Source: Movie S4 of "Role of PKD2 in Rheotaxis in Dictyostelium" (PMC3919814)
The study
The authors make knockout strains of the amoeba Dictyostelium discoideum, each lacking one putative ion channel or adhesion protein, and compare how the cells migrate with and without a steady fluid flow over them.

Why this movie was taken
It shows cells lacking pkd2, a gene for a putative calcium channel of the TRP family, under flow. Companion movies show the same strain without flow, and wild-type cells with and without flow. Cells were left to attach to a glass coverslip in buffer with 1 mM calcium, then placed in a parallel-plate flow chamber. Fluid runs from right to left, at a shear stress of 4 Pa. Single panel, phase contrast, 10× objective, no fluorescent marker. The red lines are not explained in the caption; they are probably the paths from the software used to track single cells. Field 160 × 95 µm. The caption says one image every 15 s for 10 min, but the file has only 30 frames, so the exact time covered is unsure.

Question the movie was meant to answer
How do cells without pkd2 move while fluid flows over them, and does their movement have any relation to the flow direction?

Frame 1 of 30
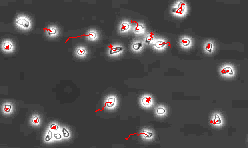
These Dictyostelium amoebae, all lacking Pkd2, are attached to glass and crawl by pushing out actin-driven pseudopods at the front, gripping the substrate, and pulling in the rear with myosin II. In earlier work on wild-type cells, shear flow biased crawling along the flow, and speed and directionality depended on external calcium (PMC4160188, PMC8415421), so calcium entering through a force-sensitive channel could be what tells the cell which side to extend. Pkd2, a putative TRP calcium channel, is a candidate for that role. The experiment asks whether cells without it still crawl, and whether they still orient to the flow.

At this moment the cells are holding on against 4 Pa of shear, singly or in small groups. Most are compact and rounded, with the bright phase halos expected of fairly thick cells, while a few are elongated or angular, suggesting polarity or protrusion. Shape alone does not show a shared orientation.

The tracks are already drawn in this first frame, so they probably show each cell's whole path, including movement still to come. Many are tight knots, implying little net displacement; a few longer ones reach downstream from their cells, and one shorter path points upstream. That hints at varied motility, but a still frame cannot show any cell's direction.

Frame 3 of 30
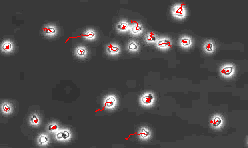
Shear is testing adhesion while the attached cells keep remodelling and crawling. Two cells vanish within a single frame interval: a large one near the downstream edge and the neighbour of a rounded cell in mid-field. Crawling could not take them out of view that fast, so they probably lost their grip and were swept away. Without the wild type for comparison, this cannot be blamed on the loss of Pkd2.

The remaining cells shift by at most a few micrometres. Several, including the one with the longest track, edge downstream, but one cell in the upper central group stretches and advances upstream, which passive drag cannot explain. An angular cell nearby becomes rounder, probably as myosin II contraction pulls in its extensions. The cluster of four loosens as one member moves off and two others press together. So motility persists without Pkd2, though two intervals are too few to judge directional bias.

Cells are advancing along unchanged tracks, supporting the idea that these were drawn in advance.

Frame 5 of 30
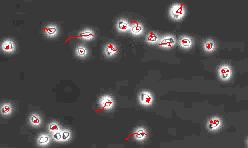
Shear removes another weakly held cell while those that keep their grip go on crawling. The small untracked cell below the upper central pair is gone within one frame interval, far too fast for crawling, so it probably detached. Its lack of a track suggests that only cells that stay were followed, so the tracks may under-represent weak adhesion.

The cells still disagree on direction. The longest-track cell, now stretched along the flow, and two lower central cells each advance about 2–3 µm downstream, a plausible crawling distance, though some passive creep is possible. The elongated cell in the upper central group again moves upstream, a dark region building at its leading end, probably a pseudopod.

A mid-field cell loses a dark patch on its upstream side, then gains one downstream while barely moving. If these are protrusions, its actin machinery is switching sides, giving turnover without persistent polarity. The pressed pair in the lower cluster now shows two separate outlines, so their contact is loosening.

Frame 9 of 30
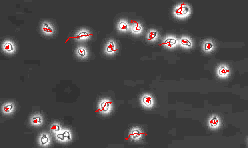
The cells that remain are now crawling in different directions, and none is lost over these four intervals, so the most weakly held cells may already be gone. The longest-track cell, the lower central cell and the upper downstream cell each gain roughly 2–3 µm along the flow. Against it, the large cell at the upper edge moves about 3 µm and the elongated cell in the upper central group about 1.5–2 µm. The elongated cell pulls clear of its downstream neighbour and meets the upstream one, so it is generating traction against drag.

The mid-field cell shows why many tracks are knots: it pushes a thin extension downstream, lengthens, then withdraws it and rounds up slightly upstream of where it began. Probably actin built a pseudopod that was not stabilised, and myosin II retracted it; drag did not decide the outcome. Loss of Pkd2 therefore leaves protrusion and retraction working, but directional bias is still unresolved.

The lower pair's outlines touch again, so their contact fluctuates rather than steadily loosening as I suggested.

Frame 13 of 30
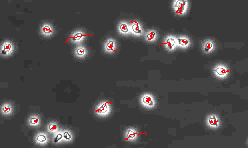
The surviving cells all keep their grip, and now differ mainly in how long they hold a direction. The longest-track cell and the lower central cell each continue about 3 µm downstream, and the elongated cell that had been travelling upstream stalls, shortens, and builds a dark region on its flank, across the flow. Its upstream neighbour extends toward it and they stay in contact. The large upper-edge cell also turns from its earlier upstream course, moving about 3 µm across the flow and partly out of view, so drag is not setting its path.

New dark extensions, probably actin-driven pseudopods, appear on different sides: downstream on the downstream-edge cell, but upstream and to the flank on one upper central cell. The lower pair separates again as its downstream member stretches away from its partner. Without Pkd2, then, protrusions still form at varied sites. The steadiest movers so far go with the flow, but they are too few to show a population bias, and drag may assist them.

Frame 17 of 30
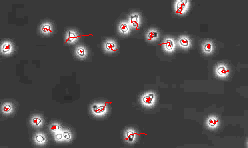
The cells keep choosing new fronts, and two repolarize across the flow in opposite directions. The upstream member of the upper central pair withdraws the dark extension it had on its lower upstream side. It then extends from the opposite end, and its body follows by roughly 5 µm while staying beside its downstream partner. The earlier extension therefore did not become the new front; probably actin assembly shifted to the other end while myosin II drew in the old one. The former upstream mover does the reverse: its flank extension lengthens, the body stretches into it, and the cell rounds up about 1.5 µm across the flow, so that front held. Drag along the flow would produce neither path.

The longest-track cell advances another 4 µm or so downstream, compacting before it becomes angular again, and a lower central cell gains about 2.5 µm behind a dark downstream extension. Against them, two cells near the lower cluster edge 1.5–2.5 µm upstream, and the downstream-edge cell retracts its extension. The lower pair touches again as its downstream member rounds up. No cell detaches. Loss of Pkd2 thus spares repolarization and adhesion in these cells; the longest movements still favour downstream, but whether the population does remains unsettled.

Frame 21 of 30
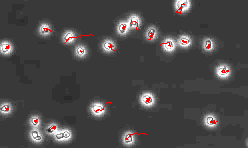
The cells still build and drop fronts on several sides, but this interval's net steps lean downstream. The mid-field cell stretches across the flow, then rounds up within three frames almost where it began, probably because myosin II retracts a pseudopod that found no lasting grip. The small cell between the upper central pair and the former upstream mover loses its dark upstream extension and regrows one on its flank, ending elongated across the flow, so its actin assembly has relocated.

The longest-track cell gains about 2 µm downstream, and the cluster cell nearest the lower pair nearly 3 µm behind a dark leading extension. The cell at the lower edge moves about 3 µm, mainly across the flow, after pushing a dark extension that way. An untracked cluster cell becomes two-lobed and moves about 3 µm downstream and across the flow, until it touches its neighbour. These shape changes point to active crawling, though sub-micrometre to 1 µm shifts in rounded cells could be passive creep. Not all cells shift, so stage drift is unlikely.

None detaches. A downstream bias without Pkd2 looks more plausible, but unproven.

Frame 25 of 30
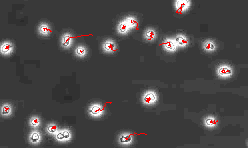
Pseudopods now become real steps in opposite directions. The mid-field cell, which had repeatedly withdrawn its extensions, grows a thin one on its upstream flank, becomes two-lobed as its body enters it, and rounds up about 2 µm upstream and across the flow. This time the front was probably anchored before myosin II pulled in the rear, work that drag cannot do.

The upstream member of a close pair beyond the upper group extends a dark pseudopod downstream, and its body follows by about 2 µm until its outline nears its neighbour, which has meanwhile extended upstream. The cell at the lower edge lengthens along the flow and gains about 2 µm downstream, while the longest-track cell veers across the flow as it continues downstream.

None detaches. Without Pkd2, cells can still step against the flow, so any downstream bias is a tendency; these few steps cannot separate flow sensing from drag-assisted crawling.

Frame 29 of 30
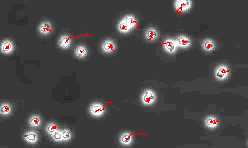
The cells are still turning over fronts, and some recent steps are reversed. The upstream-most cell loses a dark extension on its upstream side, rounds, then builds one on its lower downstream side, and its body follows by nearly 2 µm, probably as actin assembly relocates the front. An untracked cluster cell likewise moves about 2.5 µm downstream, ending with a pointed downstream end. The downstream member of the lower pair again parts from its partner.

The close-pair cell that had stepped downstream, however, lengthens back upstream by about 1.5 µm, so that step was not lasting. Its upstream neighbour stretches across the flow, then rounds up almost in place. The longest-track cell slows, gaining about 1.5 µm downstream and across the flow. None detaches.

With cells near the ends of their paths, the three longest tracks run 10–18 µm downstream, one runs about 6–7 µm upstream, and most stay knotted. Without Pkd2, some cells thus travel with the flow, but the no-flow and wild-type movies are needed to tell whether flow sensing is intact.

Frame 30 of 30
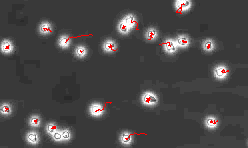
The cells end as they behaved throughout, making and withdrawing fronts without agreeing on a side. The mid-field cell builds a dark, pointed extension on its upstream flank in one frame interval while its body stays almost in place. This is probably an actin-driven pseudopod pushed out against drag, though whether it will anchor is unseen. The upstream-most cell loses its dark downstream extension and rounds up with under 1 µm of net shift, and the untracked cluster cell draws in its pointed downstream end, its outline recentring about 1.5 µm upstream, so part of its recent step is undone. Myosin II contraction probably drives both retractions. The others barely change and none detaches.

So without Pkd2, protrusion, retraction and, in most cells, grip persist under flow, but few fronts become sustained travel. The knotted tracks would fit a weakened directional response, or simply poor motility; the few long downstream paths keep residual sensing or drag-assisted crawling possible.

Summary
Attached amoebae resist shear through substrate adhesion while turning over pseudopods, which actin probably builds and myosin II retracts; a cell travels only when a front anchors and its body follows. The file spans roughly 7–10 min. Three cells vanish by frame 5 (about 1 min), too abruptly for crawling, so they probably detached; no later loss was seen. By frame 5 one upper central cell has moved about 5 µm upstream; it gains little more but keeps the ground. Around frames 13–17 (3–6 min) cells re-form fronts on other sides, and one cell of the upper central pair moves about 5 µm across the flow. By frame 25 (6–8 min) the mid-field cell has stepped upstream, and at frame 30 it extends that way again. Most cells end within a few micrometres of their start. Four travel about 9–18 µm, all downstream: three tracked cells and one untracked cluster cell. Without Pkd2, protrusion, retraction and repolarization therefore persist, but sustained travel is uncommon.

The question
Cells lacking Pkd2 crawl under flow, mostly with short, reversing steps. Their relation to the flow is weak. Between frames 1 and 30, of 23 remaining cells about 12 shift more than 1 µm downstream, 3 upstream, and the rest hardly along the flow; the average is about 3 µm downstream, carried largely by four cells. Cells also move upstream (frames 1–9, 17–25) and across the flow (13–17), and drag may assist the downstream steps.

The companion movies set the scale. Wild-type cells under the same flow follow long paths lying along it, typically about 15 µm, with about 18 of 20 tracked cells going downstream. Here the typical tracked cell ends about 5 µm or less from its start. Without flow, mutant paths are about 9 µm and point in mixed directions, while wild-type paths are about 16 µm. The mutant is thus less motile even at rest, which explains part of the difference, but flow aligns wild-type travel and seems instead to shorten the mutant's. This supports a weakened directional response without Pkd2, possibly with a residue. It rests on one movie per condition, chosen tracks and a denser wild-type field, so flow sensing, poor motility and biased slippage cannot be fully separated.

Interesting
1. Detachment is confined to the start, which could mean that adhesion varies between cells or strengthens under load. I am fairly sure of the losses, but not of the cause. The wild-type field also empties under flow, throughout its movie, though some of those cells may simply leave the view, so the losses here are no sign of weaker mutant adhesion. Stepped shear with interference reflection imaging of contact area, in mutant and wild type, would test this.

2. Fronts form often but rarely last: the mid-field cell repeatedly extends and withdraws, and dark extensions relocate on several cells. Pkd2 loss might impair front stabilization, or the cells might simply be poorly polarized; their short paths without flow fit the second. In other work, Pkd2 did not appear to be needed for the initial response to a brief shear pulse (PMC8415421), so any role may lie in sustained steering. I am confident of the turnover but unsure about Pkd2. Imaging an actin reporter and a calcium indicator, with Pkd2 re-expressed as rescue, would help.

3. Neighbours touch and part repeatedly, and the lower pair stays together while a cluster mate travels about 10 µm. Contact, or local shielding from flow, may restrain movement; simulations elsewhere do find that neighbours shield each other from shear (PMC11592243), but the link to movement here is a guess from few cells. Comparing isolated and paired cells at several densities, with and without flow, would test it.

